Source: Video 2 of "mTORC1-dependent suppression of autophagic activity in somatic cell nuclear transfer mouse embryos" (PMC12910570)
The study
The authors compare autophagy in preimplantation mouse embryos made by in vitro fertilization (IVF) or by SCNT with cumulus cell nuclei, using immunostaining, live imaging and RNA-seq.

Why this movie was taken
To follow autophagic activity in living embryos. Left panel, representative IVF embryo; right panel, representative SCNT embryo; parts of neighbouring embryos are also in view. Embryos were injected at 6 h with mRNA for the probe GFP-LC3-RFP-LC3ΔG, which the cell's ATG4 cuts in two. GFP-LC3 (green) goes to autophagosomes and is degraded in autolysosomes; RFP-LC3ΔG (red) does not and is the internal control, so a higher red/green ratio means more autophagic activity. Overlap looks yellow. Widefield fluorescence, 20× objective, one time point every 30 min; the clock (h:min after insemination or activation) runs from 24:00 (2-cell embryos) to 93:30. No scale bar is visible. Whether this SCNT embryo had trichostatin A is not stated in the caption.

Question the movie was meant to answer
How do the green and red probe signals change over preimplantation development, and do IVF and SCNT embryos differ?

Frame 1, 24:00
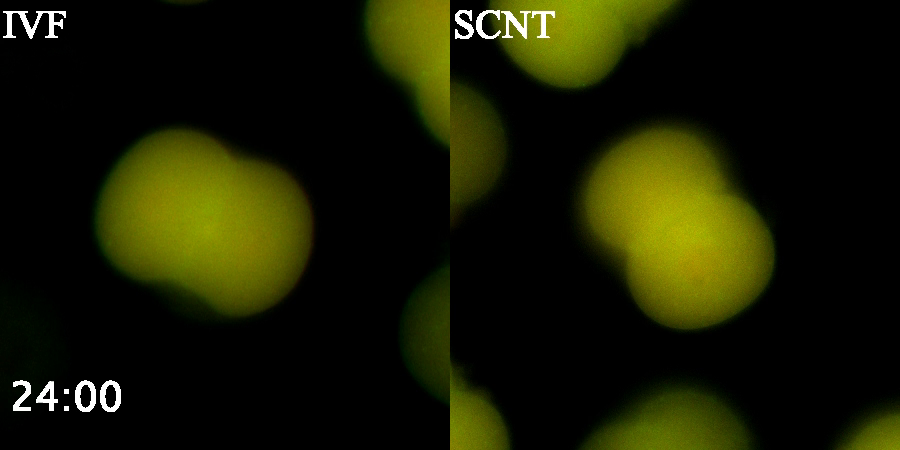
Each embryo here is at the two-cell stage, living largely on protein and RNA stored in the egg while its own genome takes over. Autophagy helps with this handover: LC3 coats membranes that enclose cytoplasm, and fusion with lysosomes degrades the contents into reusable amino acids. In mouse embryos, other work shows autophagy induced by fertilization, damped around the two-cell stage, then rising again, and needed to develop past the four- to eight-cell stage [PMC11864692]. The SCNT embryo faces the same task with a cumulus cell nucleus that the egg cytoplasm must reprogram, and the movie asks whether its autophagic activity follows the same course.

ATG4 releases the two probe halves in equal amounts, so autophagic flux should lower GFP-LC3 relative to RFP-LC3ΔG. The injected mRNA is finite, so a later fall in both signals could simply reflect probe turnover.

At 24 h, both embryos have translated the probe, and GFP-LC3 and RFP-LC3ΔG overlap diffusely through all four blastomeres. Substantial GFP-LC3 therefore remains, though this does not mean autophagy is off. No autophagosome puncta are resolved, as expected with widefield blur. Faint RFP-richer patches, clearest in one SCNT blastomere but also present in the IVF cells, are probably nuclei; in the companion IVF movie such patches lie over nuclei seen in transmitted light. The faint body in the IVF cleft is probably a polar body. The embryos start with nearly the same signal balance.

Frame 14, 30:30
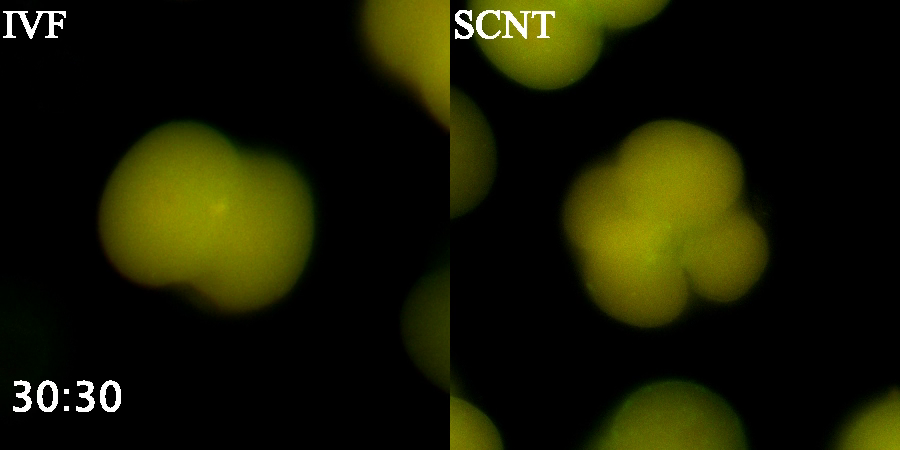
The SCNT embryo has completed its second cleavage: its two blastomeres kept their shape through 29:30, then both divided within about an hour, leaving four cells, one apparently smaller. Each blastomere carried an RFP-richer patch early in the interval, but these were lost by 29:30, just before cleavage. This fits nuclear envelope breakdown at mitotic entry and supports the earlier nuclear reading. The IVF embryo stays at two cells, probably still in interphase. The SCNT lead may partly reflect different clock starts, since sperm must first penetrate the egg after insemination, and one embryo cannot show a general difference in timing.

A compact bright spot persists near the IVF cell contact, while similar spots in the SCNT embryo come and go. They could be clustered autophagosomes, probe aggregates or out-of-focus material. GFP-LC3 still overlaps RFP-LC3ΔG in both embryos, so cleavage brings no clear change in autophagic readout; the slight SCNT dimming may simply reflect thinner daughter cells in widefield.

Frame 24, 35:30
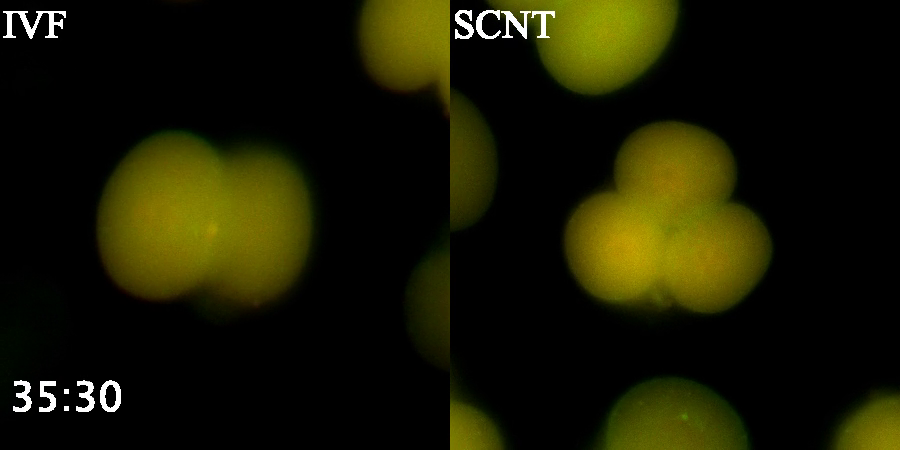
The SCNT blastomeres have settled into four-cell interphase. They shifted around one another soon after cleavage, and by 34:00 they hold a steady cluster with three cells in view. The fourth probably lies beneath, perhaps under the brightest cell, where overlap would add signal. The visible cells now look similar in size, so the smaller cell noted at 30:30 was probably an effect of orientation or focus.

RFP-richer patches reappear in the SCNT cells by about 31:30, an hour after cleavage, and become clearer by 33:00, as expected if nuclei have reformed and taken up probe again. These patches probably reflect nuclear partitioning of the probe rather than local autophagy.

Both embryos shift slightly and about equally toward RFP since 30:30, the ratio of RFP to GFP rising by roughly 8% in each. In the IVF embryo GFP-LC3 falls while RFP-LC3ΔG barely changes, so slow RFP maturation is not enough to explain its shift; early GFP-LC3 loss through autophagic flux fits, though uneven probe turnover could contribute. The IVF embryo remains at two cells, with faint RFP-richer patches and its contact spot persisting, consistent with a long second-cycle interphase. No difference in the pace of GFP-LC3 loss is apparent between the two embryos yet.

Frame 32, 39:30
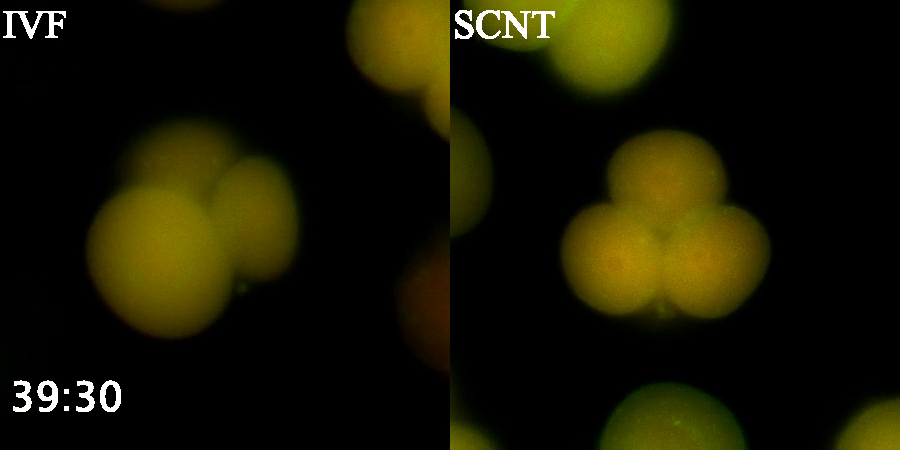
The IVF embryo begins its second cleavage asynchronously: one blastomere divides between 37:30 and 38:00, while its sister stays large and rounded, leaving three cells through 39:30. Such three-cell intermediates are common in mouse embryos, because sister blastomeres time mitosis independently. The undivided cell shows its RFP-richer nuclear patch most clearly around 37:00, then more diffusely, so whether it is entering mitosis is unclear. The contact spot is lost by 37:00, before cleavage; it may have dispersed, been degraded or left focus.

The SCNT blastomeres remain in four-cell interphase with persistent nuclear patches. Their cytoplasm looks slightly more RFP-shifted than the undivided IVF cell's, compatible with greater cumulative GFP-LC3 loss but also with their later stage.

A neighbouring IVF embryo, only partly in view, turns markedly RFP-rich from about 37:00 to 38:00 onward. Autophagic GFP-LC3 loss could explain this, as could declining health or a focus change. Variation between IVF embryos therefore cautions against reading the small difference between panels as a nuclear transfer effect.

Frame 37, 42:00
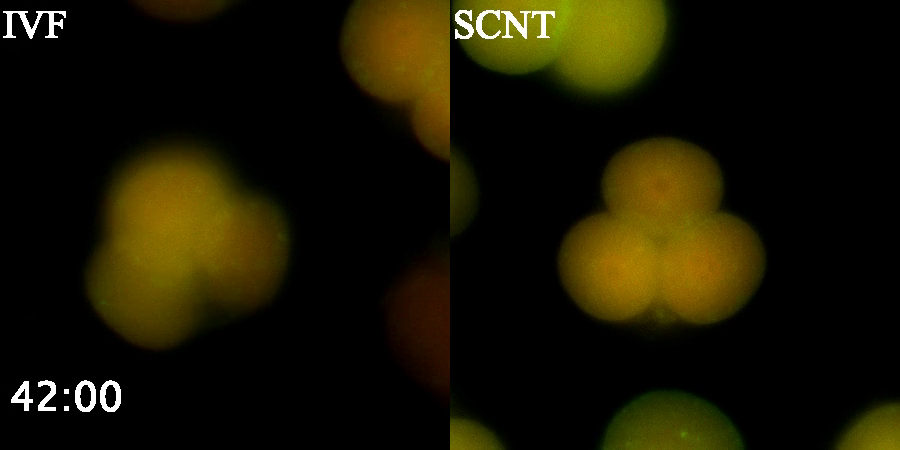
The IVF embryo completes its second cleavage: the lagging blastomere divides between 40:00 and 40:30, about 2.5 h after its sister, presumably making four cells, although overlap leaves only three clear outlines. The brightest area is probably stacked cells adding signal, not new probe.

After this cleavage, the IVF cytoplasm drifts toward RFP, most clearly in a blastomere that came from the earlier division, while small GFP-LC3-rich spots appear along the edges of some cells from about 41:00. Together these fit autophagosomes forming and GFP-LC3 being lost to autophagic flux. However, the cells also moved out of focus, and the spots could be probe aggregates or material outside the cells. IVF neighbours show a similar RFP shift and spots, and four-cell embryos in the companion IVF movie carry such spots too, so the trend is not confined to one embryo.

The SCNT blastomeres remain in four-cell interphase, keeping their arrangement and nuclear patches. They too lose about a tenth of their GFP-LC3 signal while RFP-LC3ΔG holds steady, so the two embryos are shifting at nearly the same pace and the small SCNT lead in RFP balance persists. Nothing yet separates nuclear transfer from fertilization in the readout.

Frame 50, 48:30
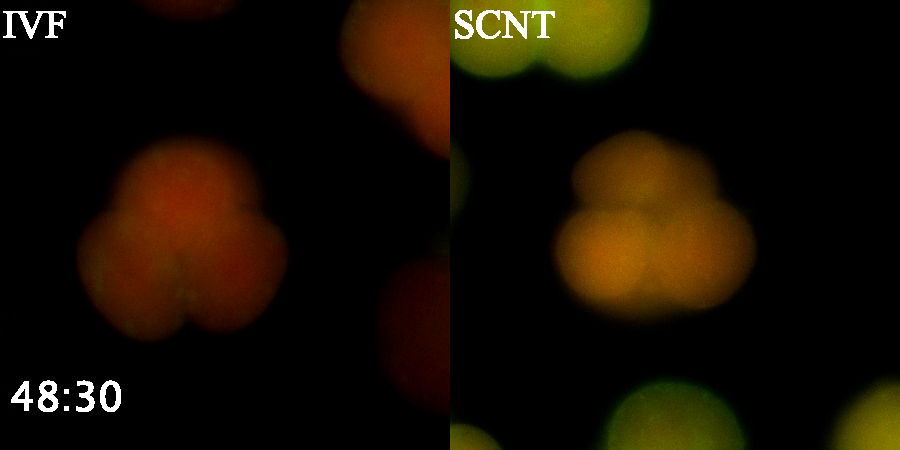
The IVF embryo loses GFP-LC3 steadily during four-cell interphase while RFP-LC3ΔG persists, the pattern expected if autophagosomes are delivering GFP-LC3 to lysosomes. Loss of both probes by general turnover fits less well. The blastomere that was already RFP-shifted leads, and its neighbours follow until all visible cells are RFP-dominated by about 46:30. GFP-LC3-rich spots are clearest around 44:00 to 47:30 and fainter by 48:30, consistent with autophagosomes forming and being consumed, although focus also changed.

The SCNT embryo shifts the same way, but more slowly. One blastomere begins the third cleavage: its nuclear patch is distinct at 46:30, diffuse at 47:30, and by 48:30 the cell has become two overlapping lobes, while the other visible cells remain undivided.

The IVF embryo has now overtaken the SCNT embryo in RFP shift despite lagging in cleavage, so division stage alone cannot explain the gap. IVF neighbours also look RFP-rich and SCNT neighbours GFP-rich, hinting at slower flux after nuclear transfer, but probe dose and the neighbours' health are unknown.

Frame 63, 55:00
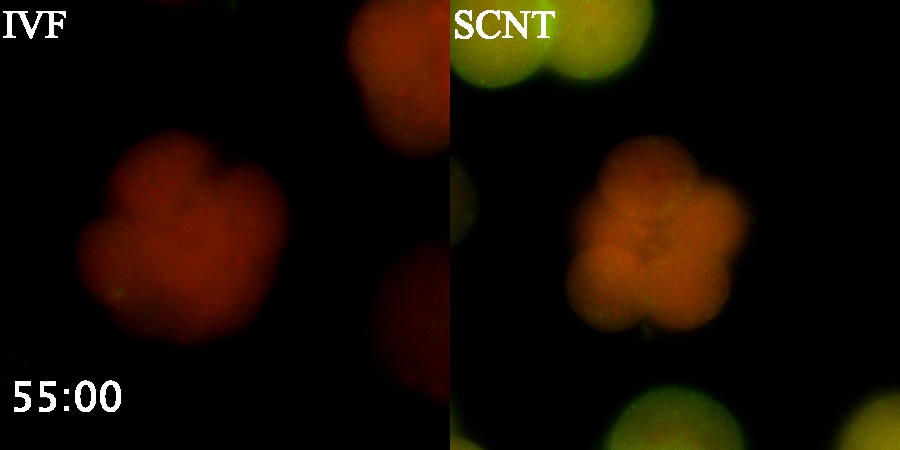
The SCNT embryo works through its third cleavage asynchronously after an unusually long four-cell stage of about 18 h. More blastomeres divide between 49:00 and 49:30. One large cell shows an RFP-richer nuclear patch at 50:00 that fades before the cell becomes two between 52:00 and 52:30, the expected order of nuclear envelope breakdown and cleavage. At least five cells are then visible, with others probably hidden; a nuclear patch in another cell from about 51:00 fits a return to interphase. GFP-LC3 keeps falling relative to RFP-LC3ΔG after the cells settle, so division alone does not explain it; autophagic flux probably does.

The IVF embryo keeps its four-cell form until about 52:30, then becomes multilobed, consistent with its own third cleavage after only about 12 h at four cells. It halves its remaining GFP-LC3 signal while RFP-LC3ΔG dims slightly, so general probe turnover adds little, and the gap from the SCNT embryo widens. A few GFP-LC3-rich spots persist at one edge.

Most SCNT neighbours stay GFP-rich and do not divide in view. Their rounded bodies are about the size of a two-cell blastomere, so they may be arrested two-cell embryos, which weakens the earlier hint that they show a nuclear-transfer effect on flux.

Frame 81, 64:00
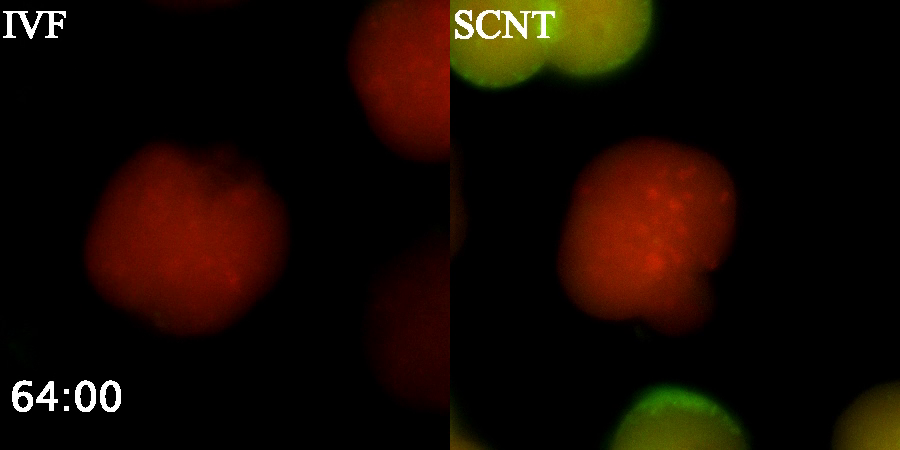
Both embryos appear to compact: blastomeres flatten against one another, probably through E-cadherin adhesion and cortical tension as known from other mouse work. The SCNT embryo's lobed outline smooths by 62:30, and the IVF embryo's also becomes less lobed. By 63:30 one SCNT cell bulges out again, perhaps rounding for mitosis or failing to stay compacted.

The SCNT cytoplasm now loses GFP-LC3 faster relative to RFP than the IVF embryo, which has little left to lose. The gap therefore narrows without closing: at 64:00 the SCNT embryo has reached the balance the IVF embryo had at about 53:00. This supports delayed rather than absent flux. RFP-rich, GFP-poor puncta emerge from about 58:00 to 59:30 and multiply. Because RFP-LC3ΔG cannot be lipidated, they are probably not ordinary LC3-coated autophagosomes; they may be lysosomes retaining RFP, which resists lysosomal digestion [PMC9385206], after bulk uptake, or aggregates. Similar puncta appear in an IVF neighbour and sparsely in the IVF embryo, so they are not specific to nuclear transfer.

The SCNT neighbours diverge. One gathers a GFP-rich cap without dividing, possibly from stalled LC3 clearance or degeneration; another at the edge of view turns RFP-rich and shows two lobes by 63:30, so GFP-LC3 retention is not general after nuclear transfer.

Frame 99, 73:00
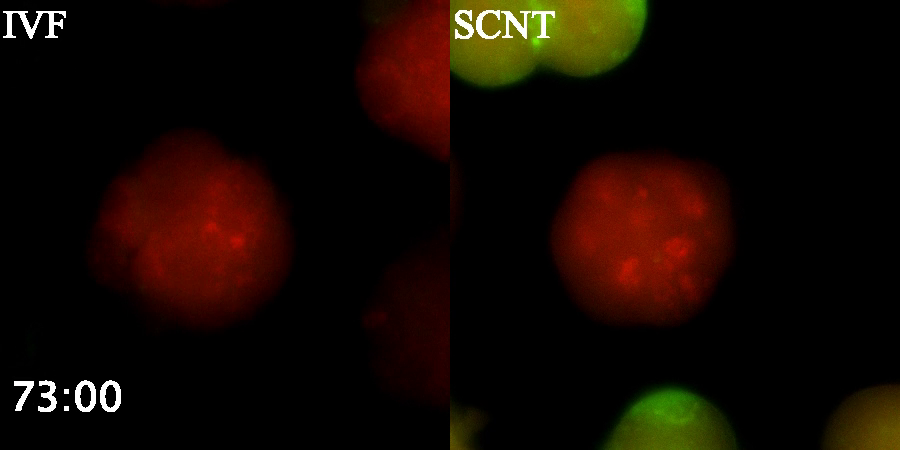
The SCNT embryo's cells round up one after another and are drawn back into the mass. The cell bulging at 64:00 is flush by about 65:30, a dimmer lobe stands out on the opposite side at 65:00, and another near the original notch at 67:30 to 68:00; each flattens within about an hour. Asynchronous rounding for the fourth cleavage is the likeliest reason, since compacted cells lose their flattened shape in mitosis, but no division is resolved. From about 68:30 the outline stays nearly smooth. Neither embryo shows a clear blastocoel.

The SCNT cytoplasm loses more of its remaining GFP-LC3, so its balance approaches that of the IVF embryo without quite reaching it, again favouring delayed rather than absent flux. Its many small RFP-rich puncta give way to fewer, larger clusters, some ring-like by 73:00. Lysosomes gathering near nuclei could produce this, as could merging aggregates; their dip at about 70:00 is probably partly focus or cell movement.

The IVF embryo develops RFP-rich streaks from about 67:00 and brighter puncta by 73:00, so these structures appear later here. Its outline becomes lobed again from about 70:30, perhaps from dividing or loosely attached cells.

Most SCNT neighbours remain GFP-rich and undivided, consistent with arrest, and one keeps its GFP-rich cap; the one at the edge of view becomes RFP-dominated.

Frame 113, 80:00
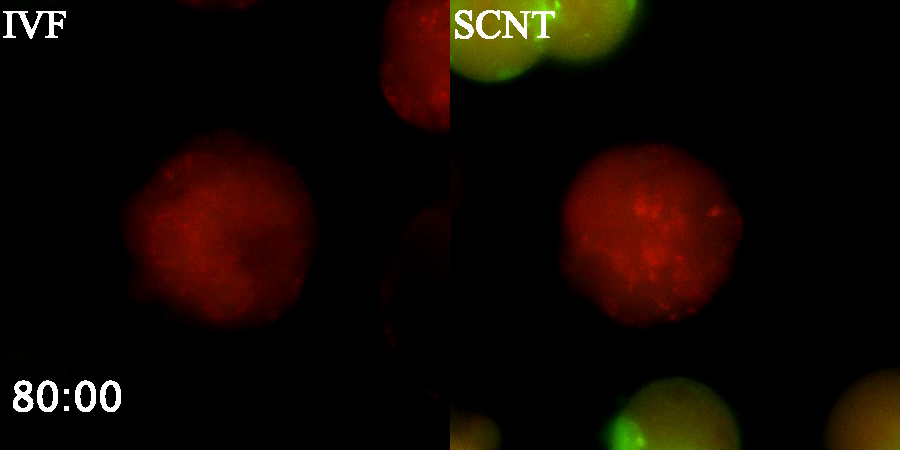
The IVF embryo probably begins forming a blastocoel, as its outer cells become trophectoderm and pump in ions that draw water after them. Its lobes draw in and the mass rounds by about 77:30, then a darker, eccentric zone appears at 80:00, bordered by a thin rim. One time point cannot exclude a focus effect, but an IVF neighbour has shown a dim interior inside a thin rim since about 75:30, as an expanding blastocyst would. The IVF embryo's bright central puncta fade, and small RFP-rich puncta now lie near its edge, perhaps carried outward in flattening cells.

The SCNT embryo remains a compact mass without a resolved cavity. Its ring-like RFP-rich clusters break into irregular groups that keep rearranging, perhaps as cells divide or shift.

Both embryos stay RFP-dominated, so GFP-LC3 is largely gone and the ratio now says little about current flux; the dimmer IVF signal may reflect probe turnover and thinning cells. Most SCNT neighbours stay comparatively GFP-rich and undivided, though one drifts slowly toward RFP and the RFP-dominated one leaves view; the capped neighbour's cap shifts sideways, probably by rotation.

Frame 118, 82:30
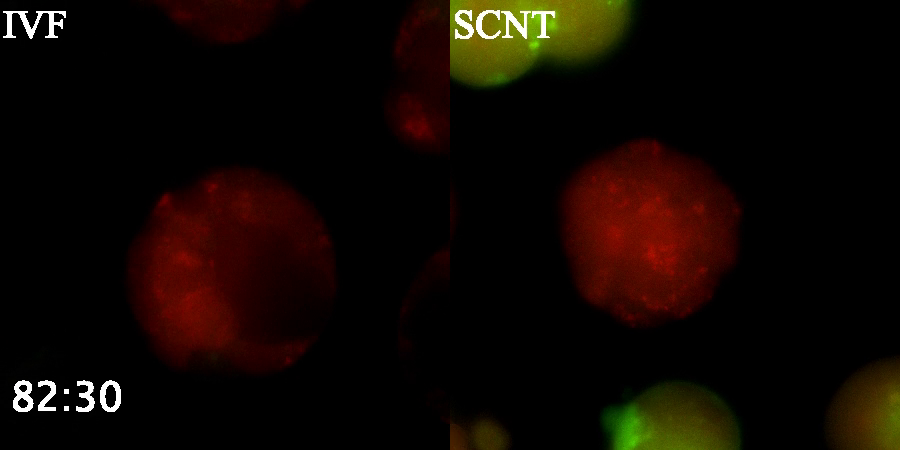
The IVF embryo is expanding a blastocoel, so the dark zone at 80:00 was not just a focus effect. The zone enlarges at every time point and has a clear border by 81:00. Known trophectoderm physiology explains this: Na⁺/K⁺-ATPase drives ions inward, water follows through aquaporins, and tight junctions hold the fluid in [PMC3617173]. The fluid gathers eccentrically, leaving a thick cell cluster, probably including the future inner cell mass, opposite a thin trophectoderm rim. The embryo's diameter grows only about 8% from 80:00, so much of the cavity's growth probably comes from cells being displaced and flattened. RFP-rich puncta become clearer in the cluster and rim, perhaps partly through focus. An IVF neighbour also develops a dim interior beside a brighter cluster.

The SCNT embryo, ahead in early cleavage, still shows no cavity. Its surface turns slightly scalloped, and its RFP-rich clusters break into smaller, scattered puncta. Both embryos stay RFP-dominated, so cavitation brings no clear change in the autophagy readout. The SCNT neighbours still in view do not divide and remain richer in GFP than the featured embryos.

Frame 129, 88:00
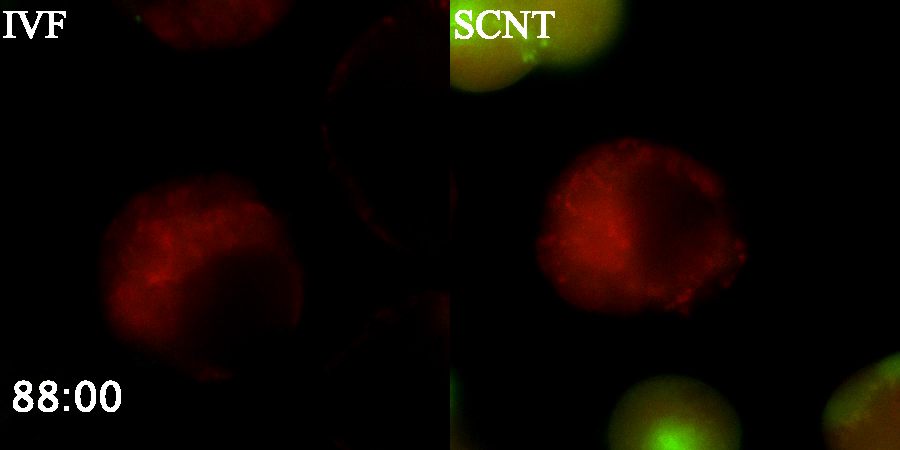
The SCNT embryo now forms its own blastocoel, so its cavity is delayed rather than absent. A faint dim zone beside one edge appears at about 84:00 and is clear by 86:00; by 88:00 it fills nearly half the embryo, with the cell mass displaced to the opposite side. Its outer cells have therefore probably become a trophectoderm sealed well enough to hold pumped fluid, about 4 to 5 h after the IVF embryo reached the same steps. RFP-rich puncta lie along the thinning wall, and a dim lobe with small bodies protrudes there from about 85:30, perhaps blebs or loosely attached cells.

The IVF blastocyst keeps swelling to about 84:00, then partly collapses within one half-hour interval: by 84:30 it has lost roughly 30% of its volume and its cavity nearly disappears. The cavity reopens from about 85:30. Mouse blastocysts commonly do this when junctions leak briefly, often around trophectoderm division, then reseal and refill. A rounded cell then projects from the cell mass into the cavity at 87:00 to 87:30, perhaps in mitosis or loosely held. A neighbouring IVF blastocyst expands into a large, thin-walled shell, whose dim signal probably reflects stretched cells.

Both embryos remain RFP-dominated through these changes, while the SCNT neighbours still in view stay comparatively GFP-rich and undivided.

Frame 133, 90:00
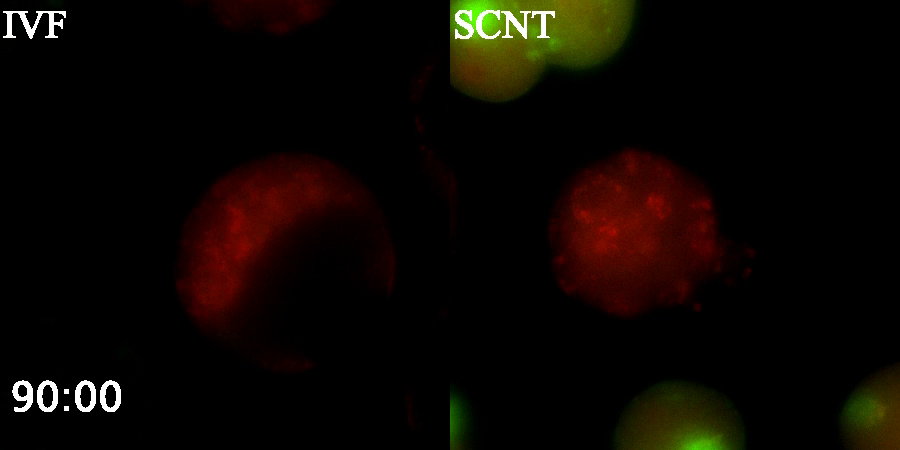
The SCNT blastocyst loses its newly formed blastocoel. It begins to shrink by 88:30; the dim cavity still occupies one side at 89:00, narrows by 89:30 and is barely resolved at 90:00, when the embryo's outline area is about 20% below that at 88:00. Its wall draws toward the cell mass over about two hours, slower than the IVF collapse. This fits fluid escaping through briefly leaky trophectoderm junctions followed by contraction, so collapse alone need not mean failure; only refilling would show that the epithelium can reseal. A dim lobe carrying small RFP-containing bodies stays out as the wall retracts and remains joined to it, so it is probably an attached cell or protrusion rather than detached fragments, perhaps pushed through an opening in the zona left by micromanipulation. RFP-rich clusters brighten across the contracted mass, probably because cells thicken and bunch together.

The IVF embryo instead keeps expanding: its cavity widens, the outline smooths and the cell mass spreads into a crescent. Its thin-walled neighbour appears to contract partly by 89:30, before the IVF embryos shift together at 90:00, so their displacement is probably mechanical.

Both featured embryos stay RFP-dominated, while the undivided SCNT neighbours stay comparatively GFP-rich.

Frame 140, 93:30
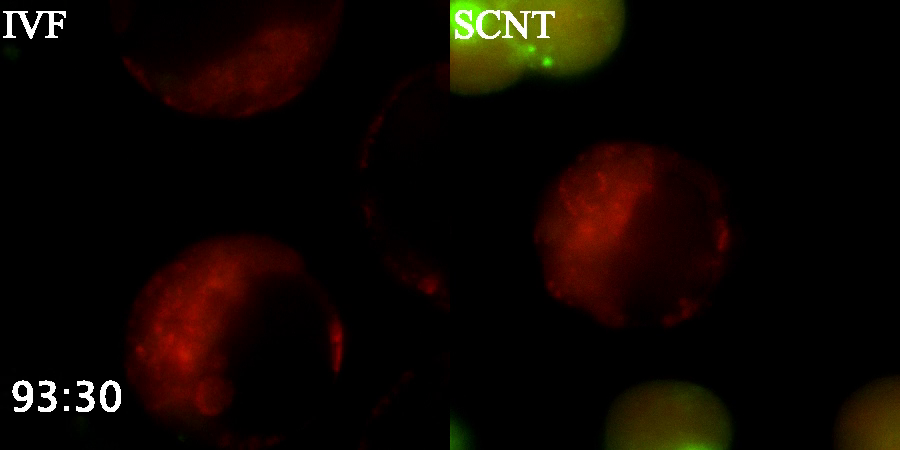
The SCNT embryo refills its blastocoel, showing that its trophectoderm can reseal and resume pumping fluid, so the collapse at 90:00 was not failure. It stays contracted through about 91:30, then a dim cavity appears on the same side at about 92:00 and fills roughly half the embryo by 93:30, with the cell mass opposite. The expanding wall reaches the protruding lobe, which is no longer distinct at 93:30, and bright puncta now lie in the wall nearby, as expected of an attached cell or protrusion.

The IVF blastocyst swells slightly further to about 91:30, then contracts by about 4% in diameter between 92:00 and 92:30 without losing its cavity. Fluid escaping briefly, as in its larger collapse at 84:30, could explain this. In the same step a rounded cell begins to bulge from its cell cluster into the blastocoel, perhaps rounding for mitosis or being extruded; no division or fragmentation is seen.

Both embryos end as RFP-dominated blastocysts, supporting delayed rather than absent GFP-LC3 loss after nuclear transfer in this pair. The SCNT neighbours in view remain undivided and comparatively GFP-rich; GFP-rich patches in two of them fade from view between 90:30 and 92:30, probably by rotation.

